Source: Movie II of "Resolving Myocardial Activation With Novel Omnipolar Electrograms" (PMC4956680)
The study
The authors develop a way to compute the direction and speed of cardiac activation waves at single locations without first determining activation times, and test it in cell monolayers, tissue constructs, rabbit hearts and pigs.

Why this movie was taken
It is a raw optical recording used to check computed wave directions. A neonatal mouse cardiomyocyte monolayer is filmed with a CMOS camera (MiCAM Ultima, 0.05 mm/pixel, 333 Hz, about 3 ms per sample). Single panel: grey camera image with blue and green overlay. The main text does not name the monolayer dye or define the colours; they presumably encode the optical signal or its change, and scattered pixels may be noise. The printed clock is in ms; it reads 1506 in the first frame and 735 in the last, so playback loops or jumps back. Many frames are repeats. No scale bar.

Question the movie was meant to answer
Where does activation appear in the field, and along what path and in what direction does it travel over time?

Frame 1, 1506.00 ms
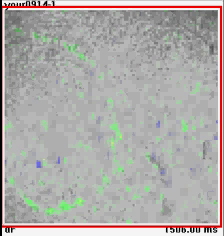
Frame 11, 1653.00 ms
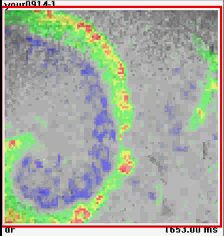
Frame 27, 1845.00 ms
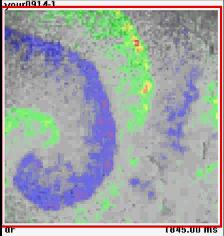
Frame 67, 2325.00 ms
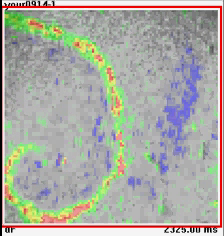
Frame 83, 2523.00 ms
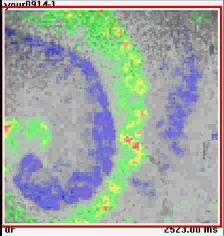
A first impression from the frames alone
A steady rotor drives an outer territory that answers only every second turn, with a border starting at the pinch. Seen: the distant reference band is cancelled near clock 0 (by definition), 1506, 3003, 4488 and 6009 ms, and uncancelled at 735, 2280, 3669-3819 and 5145-5337 ms. The central hook returns every ~748 ms on every turn. At 735 ms the hook is almost perfectly cancelled while the far band is fully exposed, so even and odd turns look the same centrally and opposite distally. Established: 2:1 block and alternans can arise when a source drives slowly recovering tissue. Inference: one sheet holds a 1:1 domain and a 2:1 domain side by side, without the border moving or the rotor breaking up over about eight turns. The background mentions none of this. It also means local activation rate, and probably wave direction, differs from turn to turn at some sites, which is a demanding test for single-location direction estimates.

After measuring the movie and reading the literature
Outer heart-cell region answers every second rotor turn
In one sheet of newborn-mouse heart cells, a steady spiral wave fires the tissue near it on every turn, but every second wave stops at a fixed line, so the tissue beyond is seen to respond at half the rate.

The movie shows a clockwise rotor in one neonatal mouse heart-cell sheet; the supplement legend confirms this and notes wavebreaks at bottom right. The question was whether tissue far from the rotor answers only every second turn. What cannot be tested here comes first: raw signals, voltage with calcium, and pacing are not in the file, so the cause of the block is inferred.

I re-sorted the frames by the printed clock, giving 113 distinct samples and seven displayed turns. Central tissue repeats every 751 ms, the far reference band every 1514 ms. The central pattern cancels at 9 of 9 turn starts; the far band alternates strictly at 9 of 9.

Because the display subtracts a reference frame, I tested the right edge by position alone, mostly outside the reference band. Its active fraction is 0.34-0.45 after turn starts 0, 2, 4 and 6, and 0.017-0.044, at or below the noise of a quiet area, after 3, 5 and 7. The middle of the arm, measured the same way, does not alternate (0.31-0.35). Nor is there a hidden bump in the band on the three skipped turns.

The wave itself shows why. Four of four waves (turns 0, 2, 4, 6) stop at a line; three of three (turns 3, 5, 7) cross it and reach the far tissue about one turn later. Between y 60 and 160 the stopping line is fixed within 2 pixels across the four blocked turns; lower down it varies by 9 pixels. It comes nearest the rotor at the pinch. The upper arm itself is activated on every turn, which narrows the first reader's claim.

The best explanation is stable 2:1 conduction block. That fronts stop on alternate turns is seen; slow recovery beyond the line is likely but untested. A response below the display threshold, or block of calcium release with normal voltage, cannot be excluded, since the monolayer dye is not named. Late baseline drift in the band and a 17-18 ms arrival difference near and below the pinch are unexplained, though small against 48 ms sampling.

The paper mentions wavebreaks, not their alternation; Figures 3 and 11 show one-window maps. The nearest work I opened is a simulation in which every second spiral wave is blocked at a slowly recovering region, with the block spreading until the spiral disappears. Here it stays put. Frequency domains around rotors are standard. This is a clean case of a known phenomenon in a single preparation, and no other movie can test its repeat.

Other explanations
Amplitude alternans with all distal cells still activated each turn: about 0.07. For: thresholded display. Against: the front stops at different places, and right edge and band show no response on 3 of 3 skipped turns.

Calcium-release 2:1 with voltage 1:1: about 0.06. For: the dye is not named for the monolayer; Fluo-4 is named for the constructs. Not excluded by the movie.

Reference-subtraction or loop artefact: under 0.01. Alternation is present outside the reference band and within the continuous 1506-6099 ms stretch; the mid-arm control does not alternate.

Independent distal pacemaker: about 0.01; the distal wave continues each passed front.

Period-2 rotor: about 0.01; hook cancels equally on 9 of 9 turn starts. Small differences near the pinch are not explained.

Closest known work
Nearest: PMC4935945 (opened by passage), simulation of a spiral wave beside a region whose refractory period exceeds the rotor period: 'each second wave is blocked at the heterogeneity'. Same: rotor, 2:1 zone. Differs: simulation, and the blocked area grows and removes the spiral; here the border is fixed over about 6 s.

PMC3465829 (opened by passage): review; stable rotors in sheep atria, tissue not followed 1:1, well-demarcated frequency domains. Same principle in whole atria with complex block.

PMC11458432 (opened by passage): cultured heart-cell sheets with alternans, conduction block and spirals under pacing; no fixed 2:1 territory around a rotor in the passages read.

PMC5641936 (opened by passage): neonatal mouse tissue model with alternans and stable reentry.

PMC6319787, PMC6004038, PMC4452796: search results only, not opened. Older closed papers on complex-periodic spirals in culture were searched for and not found.

What is left as new: only that a fixed 2:1 border is seen in this monolayer.

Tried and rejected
Loop and repeated frames: re-sorted by clock. Reference subtraction: right edge tested by position alone, and with pixels picked on turn 0 only. Circular pixel choice in my first right-edge test: replaced by a check, same result. Hidden distal response on skipped turns: none found in 3 of 3 at display threshold. Wenckebach delay and alternation of the rotor: no consistent effect; small differences of 17-18 ms near the pinch left unclaimed. First edge measure failed at y 100-140 because it began inside the reference band and was redone. Movie III as a control: too few cycles.

